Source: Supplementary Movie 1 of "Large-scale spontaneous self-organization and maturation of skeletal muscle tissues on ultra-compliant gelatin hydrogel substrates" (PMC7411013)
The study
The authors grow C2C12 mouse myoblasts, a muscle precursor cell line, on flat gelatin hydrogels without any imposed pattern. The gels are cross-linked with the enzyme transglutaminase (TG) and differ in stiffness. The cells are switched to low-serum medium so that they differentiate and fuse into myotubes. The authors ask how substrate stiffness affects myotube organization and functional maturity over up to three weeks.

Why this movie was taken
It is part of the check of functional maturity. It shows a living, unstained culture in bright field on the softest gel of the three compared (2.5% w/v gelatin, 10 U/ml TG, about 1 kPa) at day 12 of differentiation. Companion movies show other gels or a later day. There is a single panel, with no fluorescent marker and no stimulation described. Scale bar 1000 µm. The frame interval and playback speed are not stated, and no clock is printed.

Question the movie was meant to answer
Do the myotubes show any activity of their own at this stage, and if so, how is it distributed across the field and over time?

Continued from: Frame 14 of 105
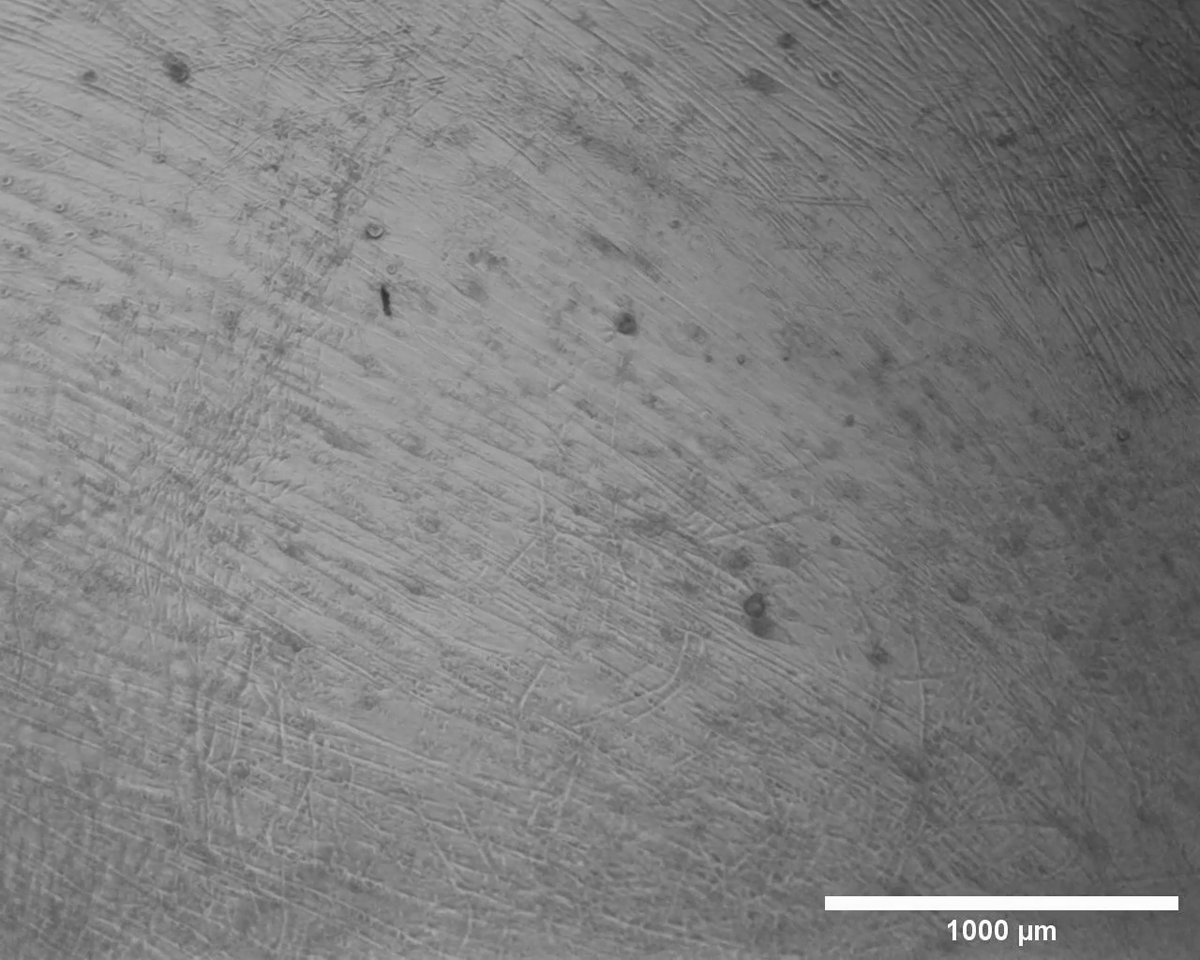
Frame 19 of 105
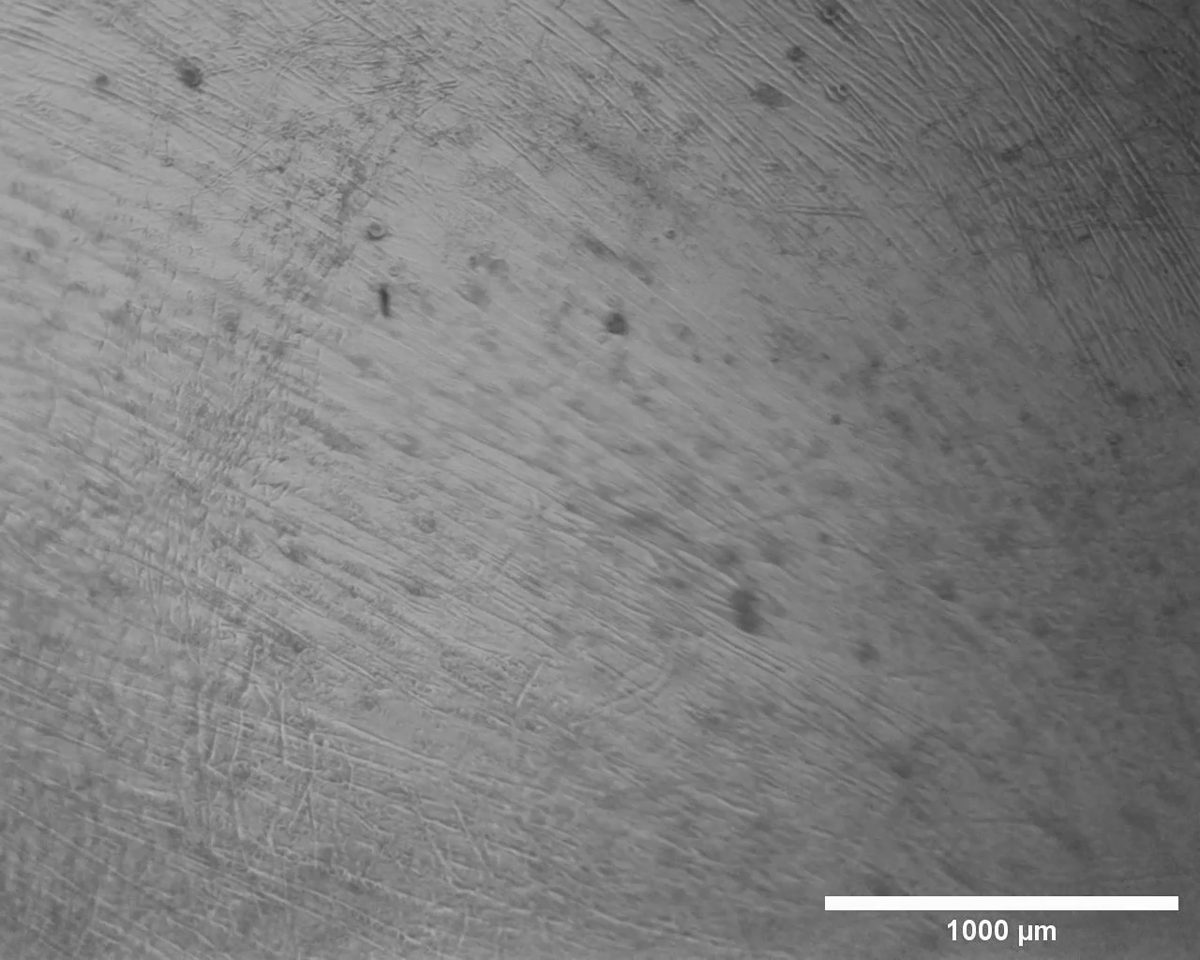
The muscle sheet rests for four frames and then begins a third movement, probably another spontaneous twitch. The bundles only creep slightly through frame 18, then move in the last step, so excitation comes in bursts separated by quiet periods. The lower centre is first pulled at frames 7, 12 and now 19, gaps of five and seven frames; the activity recurs, but so far without a steady rhythm.

Tissue again converges. Upper-left bodies move about 40 µm right and down, upper-right bodies about 50 µm down and right, and lower-centre bodies about 45–50 µm, mostly left. The dark rod between them barely moves, so it sits near the balance point this time.

The upper regions match their earlier excursions, while the lower centre falls well short of its 90–100 µm. The bundles that pull on it may be mid-stroke, more weakly recruited, or already relaxing; the softened detail there indicates motion but cannot decide. The next frame should help separate these.

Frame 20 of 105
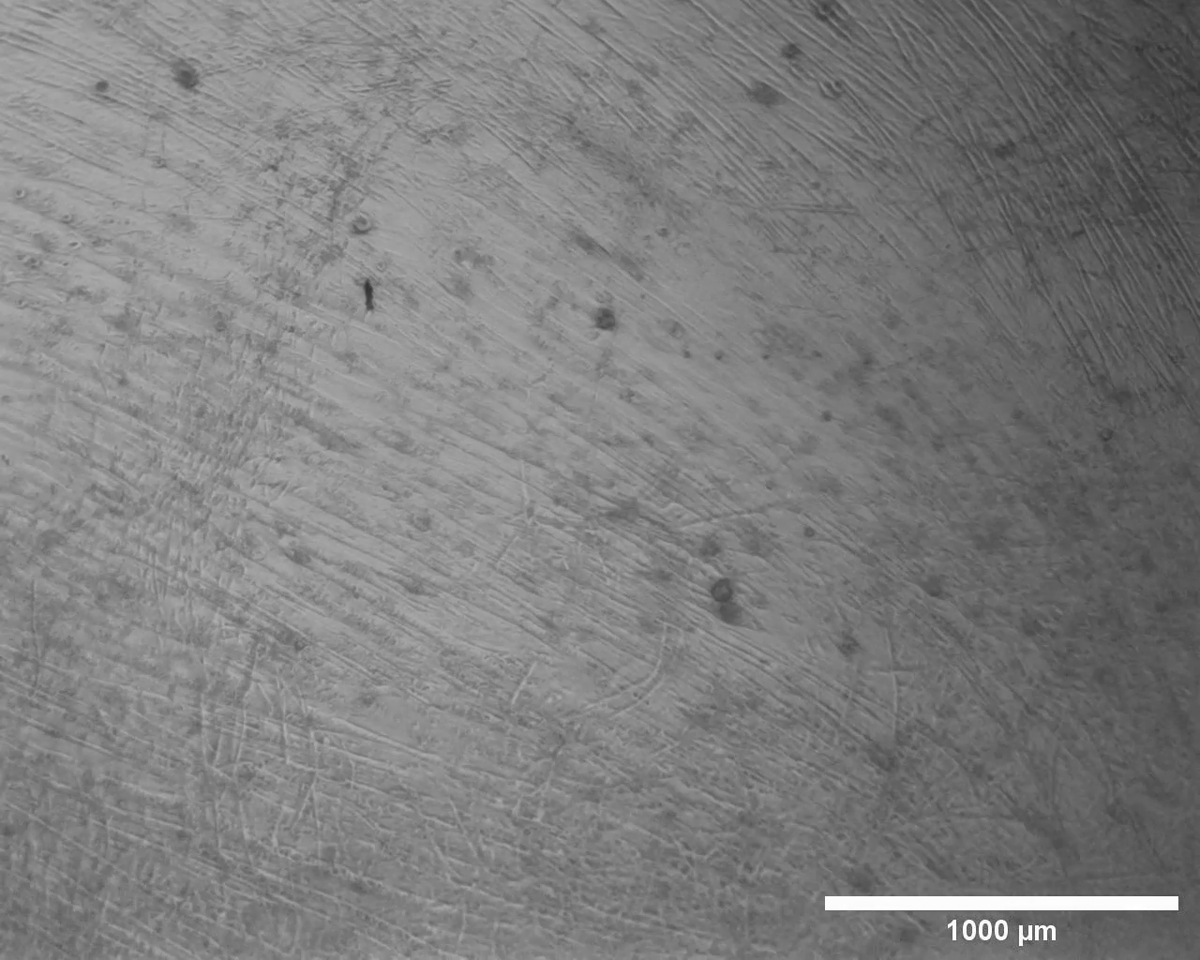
The third twitch is still pulling the lower centre, which answers the previous question: the bundles that move it were mid-stroke, not weakly recruited. Bodies there travel another 45–65 µm up and left, bringing their two-step total to about 100–115 µm, at least a match for the first twitch. Tissue to their right is carried along with little change in length, while the bundles to their left have now shortened by about 8%, so those probably do the pulling. The centre adds about 30 µm, and the dark rod, almost still one frame ago, is now carried nearly 50 µm the same way.

The upper regions are already letting go: bodies in the upper right return 15–20 µm of their 50 µm pull and the upper left eases back, although the far left edge is drawn in about 25 µm more. The rod's late shift probably reflects rebalanced tension, as the lower bundles keep drawing tissue in while upper ones slacken, though a propagating excitation could give the same order.

Thin crossing processes are now sharp although the lower centre is strongly displaced. This fits motion blur, not a height change, as the cause of the earlier softness, and suggests that the stroke is slowing near its peak.

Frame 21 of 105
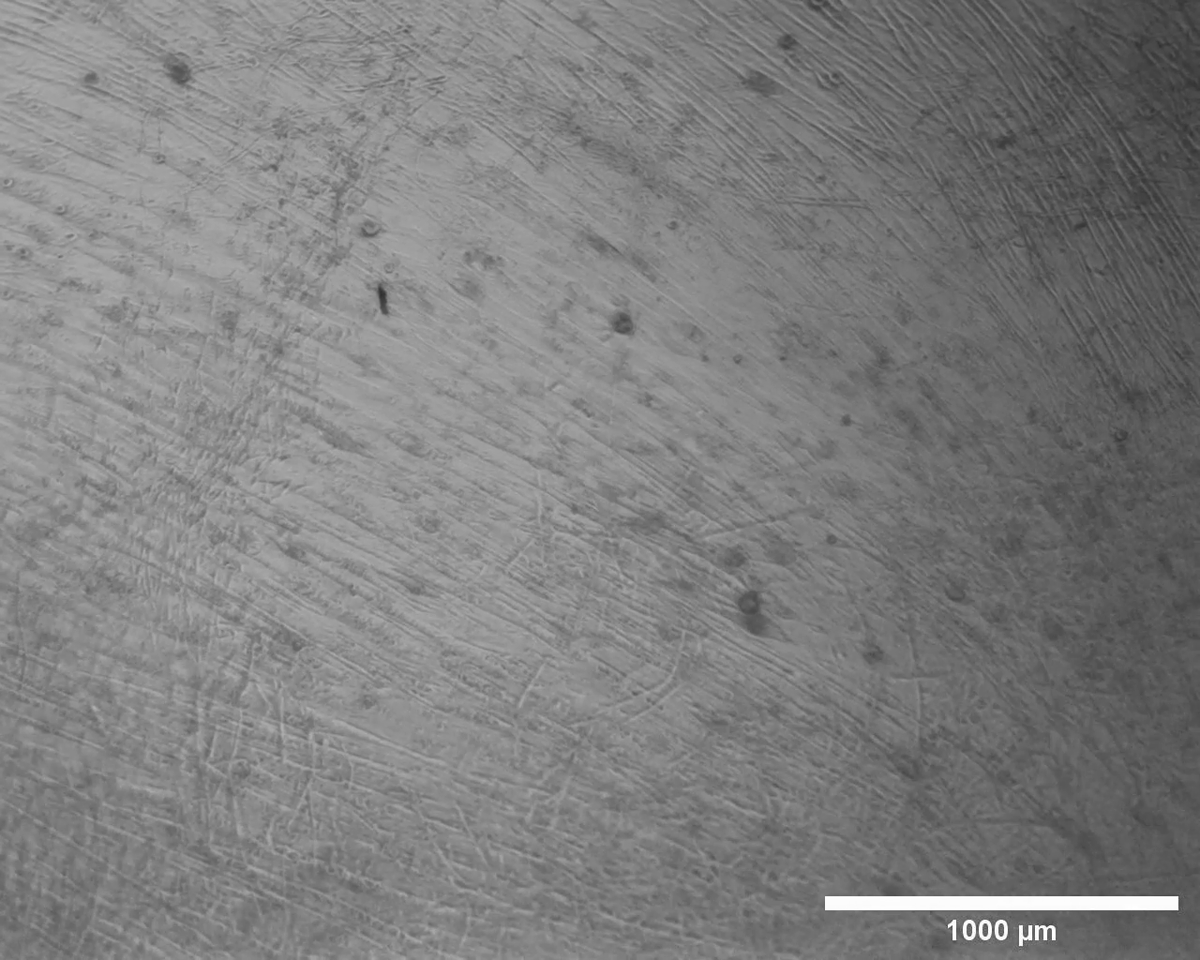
The muscle sheet relaxes from its third twitch, and the lower centre, still shortening one step ago, now lets go. Bodies there recoil nearly 90 µm down and right, repaying most of the 100 µm pull, and the centre returns about 50 µm. The dark rod slides back over 40 µm, so its late shift was reversible strain in the sheet. Bodies in the upper right and upper left finish the recovery by moving 25–35 µm up and left. Tissue left of the lower centre barely moves, so the sheet spreads around a neutral zone as bundles lengthen.

This recoil takes one step where earlier ones took two, but all three twitches are largely over two frames after motion first appears. Frame 20 probably caught a later phase, so faster calcium removal need not be invoked. The repeated near-complete return suggests that the sheet stays attached while cross-bridges detach and stretched gel and tissue pull it back.

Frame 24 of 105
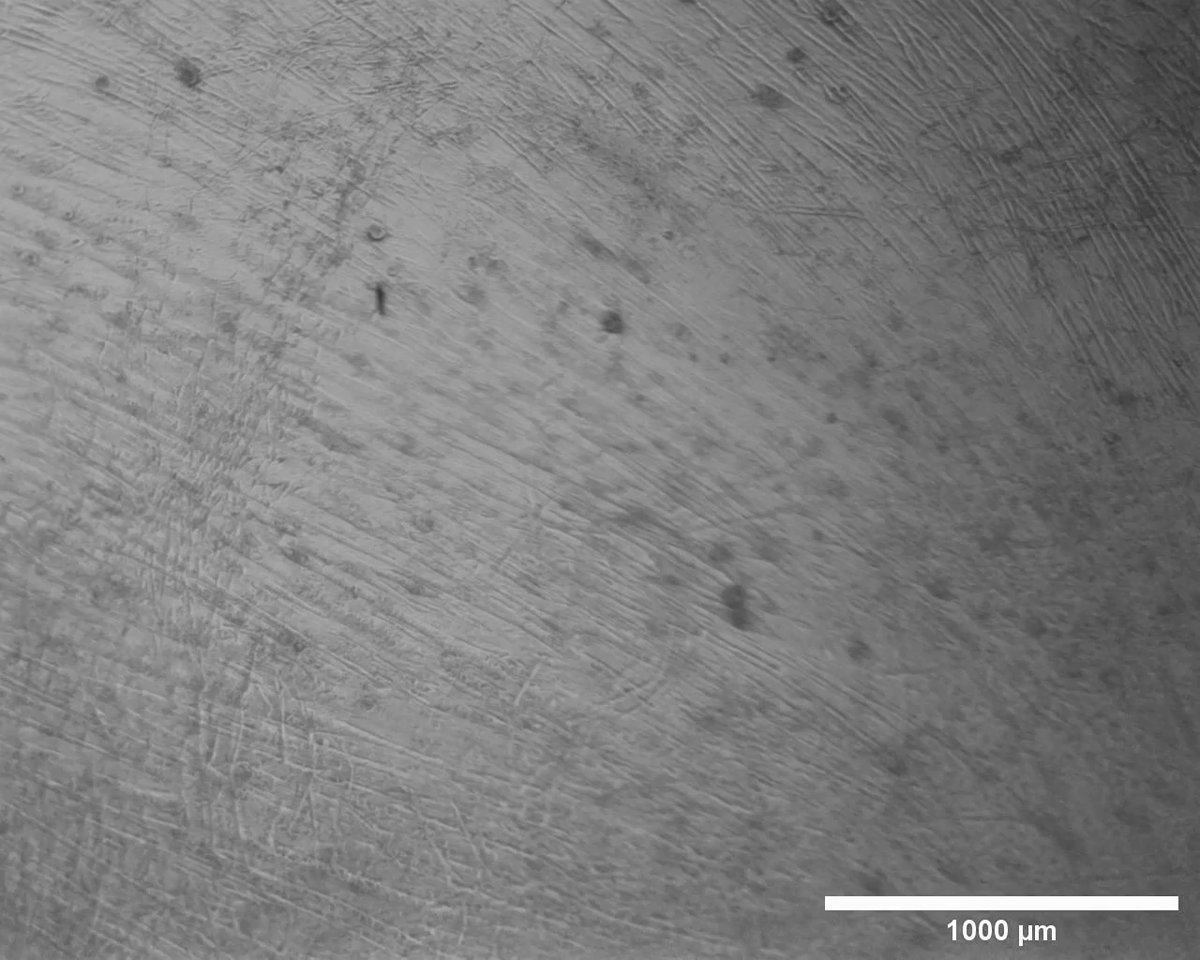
The myotube network fires a fourth spontaneous twitch, after only about one frame of rest. The third relaxation first finishes: lower-centre bodies creep another 25 µm or so down and right, then hold nearly still through frame 23. In the last step tissue converges again. Lower-centre bodies are pulled about 75–80 µm up and left, the centre about 45 µm and the rod about 20 µm, while upper-left bodies move 25–40 µm right and down and upper-right ones about 45 µm down and right.

The lower centre has now been pulled at frames 7, 12, 19 and 24, gaps of five, seven and five, so the same broad region is recruited repeatedly at varying intervals, probably set by variable excitability or pacing among coupled myotubes.

The lower centre is probably still being drawn in. In a crossed pair of thin processes there, the arm across the motion disappears while the arm nearly along it stays faintly visible, which supports motion blur over a height change.

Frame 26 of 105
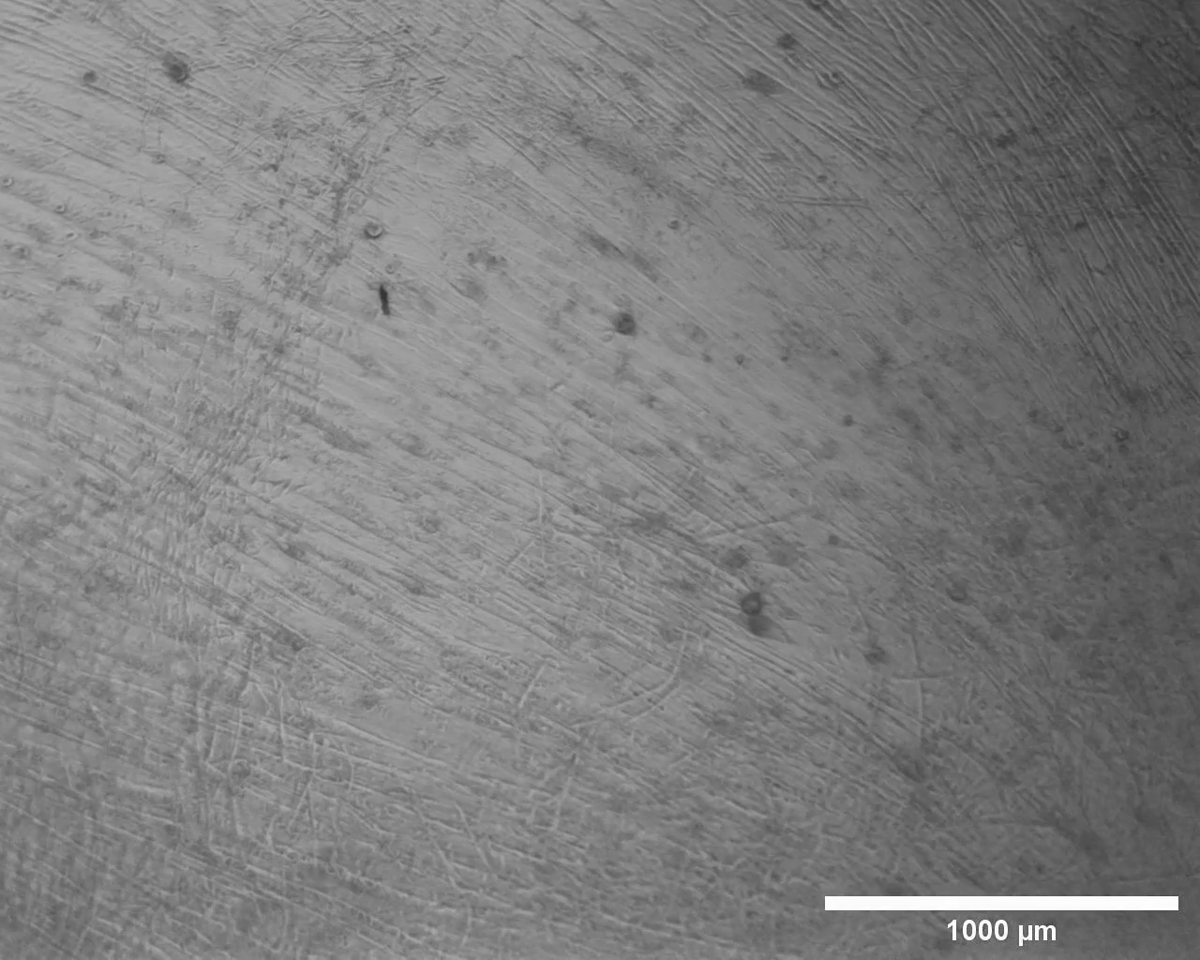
The muscle sheet completes its fourth twitch in the same regional order as the second and third: the upper regions let go while the lower centre is still contracted or being drawn in. In the first step, bodies in the upper left and upper right return about 30 µm, but those at the lower centre are pulled about 25 µm further up and left, for a total of roughly 105 µm. The rod is carried along by about 30 µm. In the next step the lower centre recoils about 80 µm and the centre about 50 µm down and right, and the rod slides back.

The repeated order suggests a preferred spatial sequence, with the lower centre reaching its peak later, rather than fresh random recruitment on each beat. It is not obligatory, because in the first twitch the lower centre moved and let go before the upper right. Conduction through coupled myotubes, or slower mechanics where excursion is largest, could produce it, though slow mechanics alone would not reverse it. Peak pull again comes close to 100 µm, so this fourth beat shows no obvious fatigue. The lower centre has about 25 µm still to recover, probably residual tension or viscous lag.

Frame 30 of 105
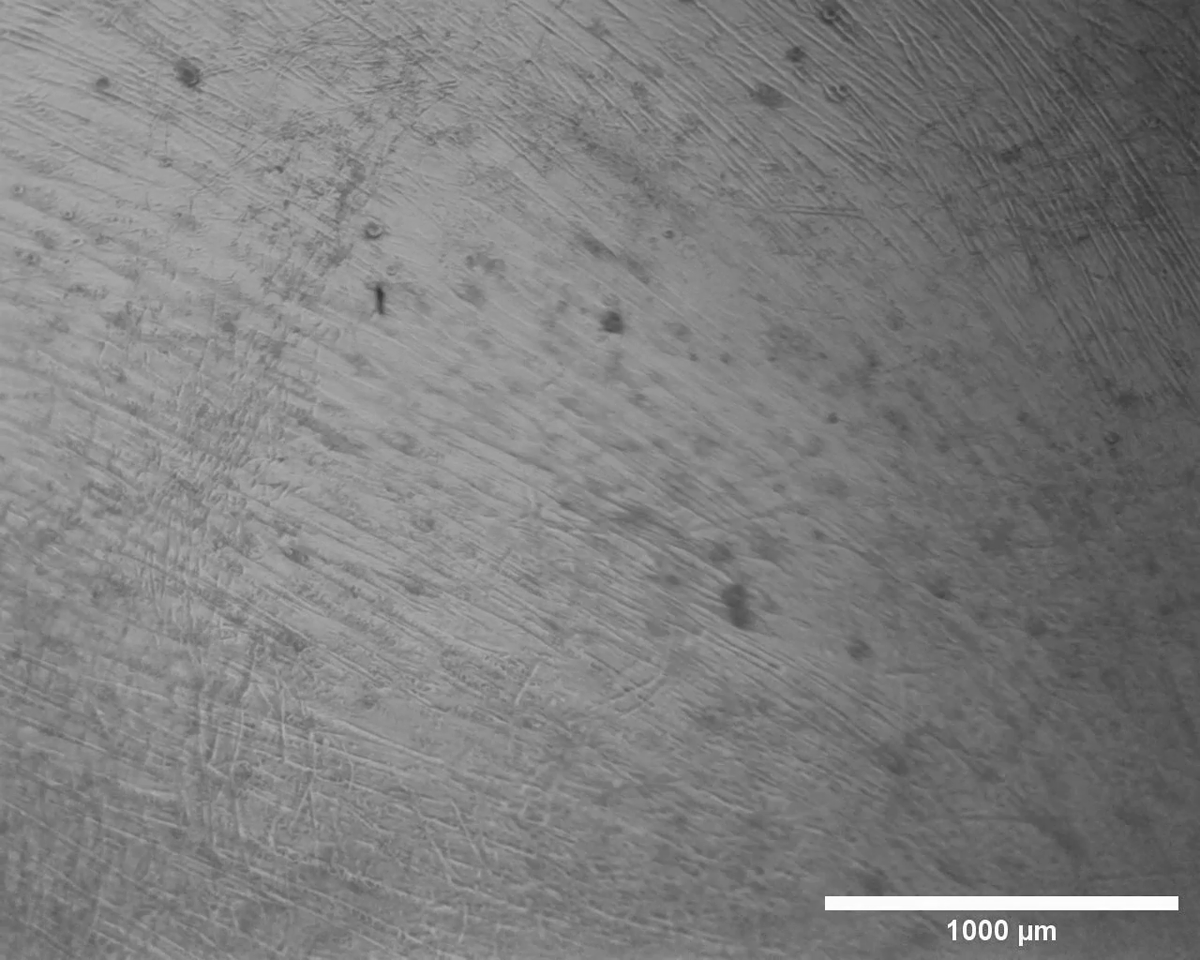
The myotube network fires a fifth spontaneous twitch after first finishing its fourth relaxation. Lower-centre bodies creep down and right by about 18 µm, then 6 µm, repaying the roughly 25 µm still owed, and hold still through frame 29. This shrinking creep fits viscoelastic recoil of gel and tissue, or the last cross-bridges letting go.

In the final step tissue converges again: lower-centre bodies are pulled about 75 µm up and left, the centre about 50 µm and the rod about 20 µm, while the upper left moves about 35 µm right and down and the upper right 45–50 µm down and right. This nearly copies the pattern at frame 24, so the same myotubes are probably recruited in the same order. Blur across the motion suggests that the lower centre is still being drawn in.

In the lower centre, onset gaps are now five, seven, five and six frames. That is a loose rhythm: if frames are evenly spaced, a fixed period would not give both five and seven, so the pacing does vary.

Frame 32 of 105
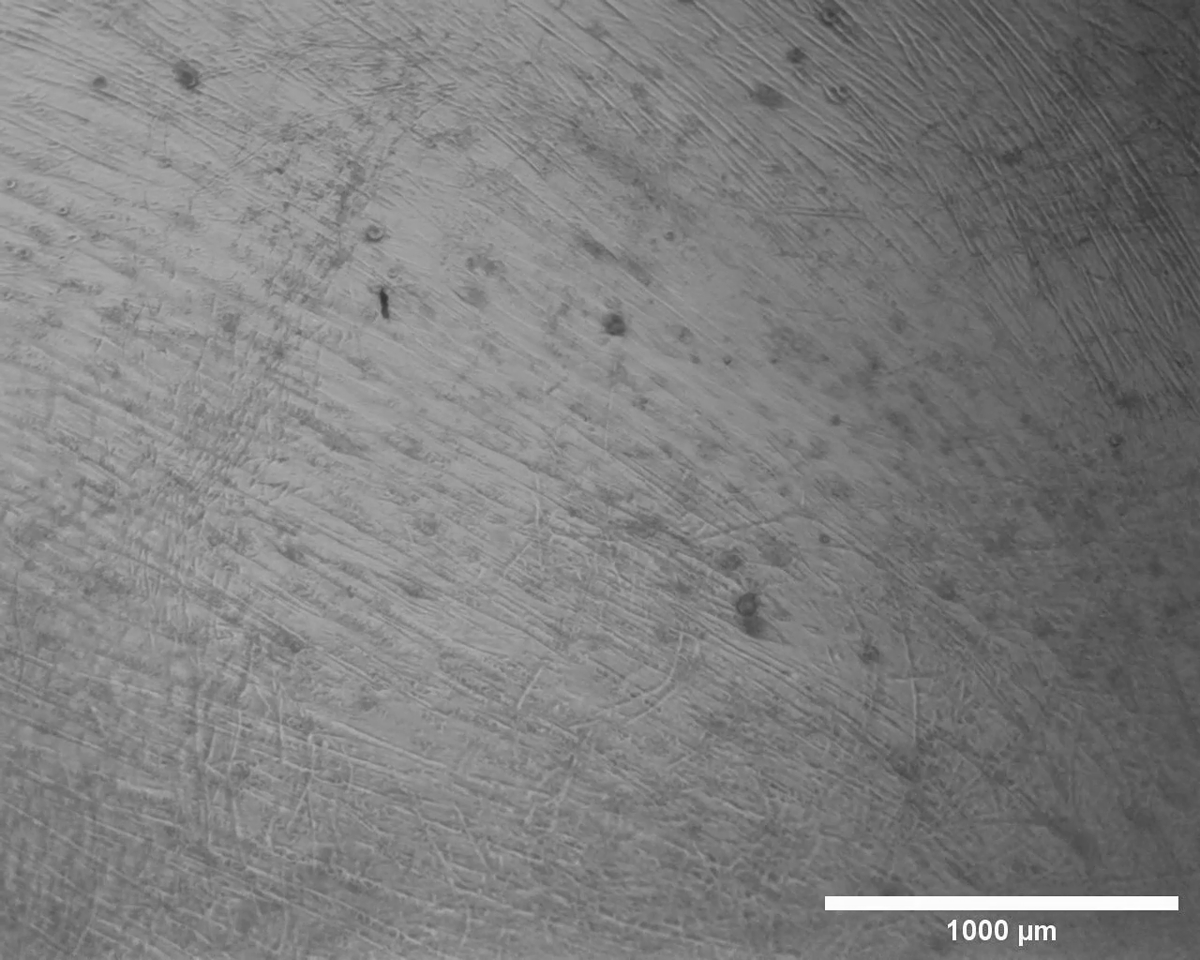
The fifth twitch peaks in the lower centre and then relaxes, but the upper regions are pulled again before they have let go. In the first step lower-centre bodies are still pulled about 30 µm up and left, giving a total near 105 µm. The peak is again about 100 µm, so there is no obvious fatigue. The rod follows by about 30 µm. In the next step the lower centre recoils about 70 µm, the rod about 50 µm and the centre nearly 30 µm, down and right, as cross-bridges probably detach. Tissue at the far left edge returns about 30–35 µm up and left, so the lower part of the sheet spreads again.

Upper-right bodies return only about 15–25 µm, then slide back down and right to about their frame 30 positions, and the dark body in the upper left is likewise drawn in again by about 15 µm. Renewed pull in two separate upper regions, just as the lower centre recoils, is more likely re-excitation than drag, and in the second twitch the upper regions also moved a frame ahead of the lower centre. This is therefore probably the start of a premature twitch, although redistributed tension cannot be excluded. The lower centre still owes roughly 35 µm; whether it is pulled again before repaying that would decide.

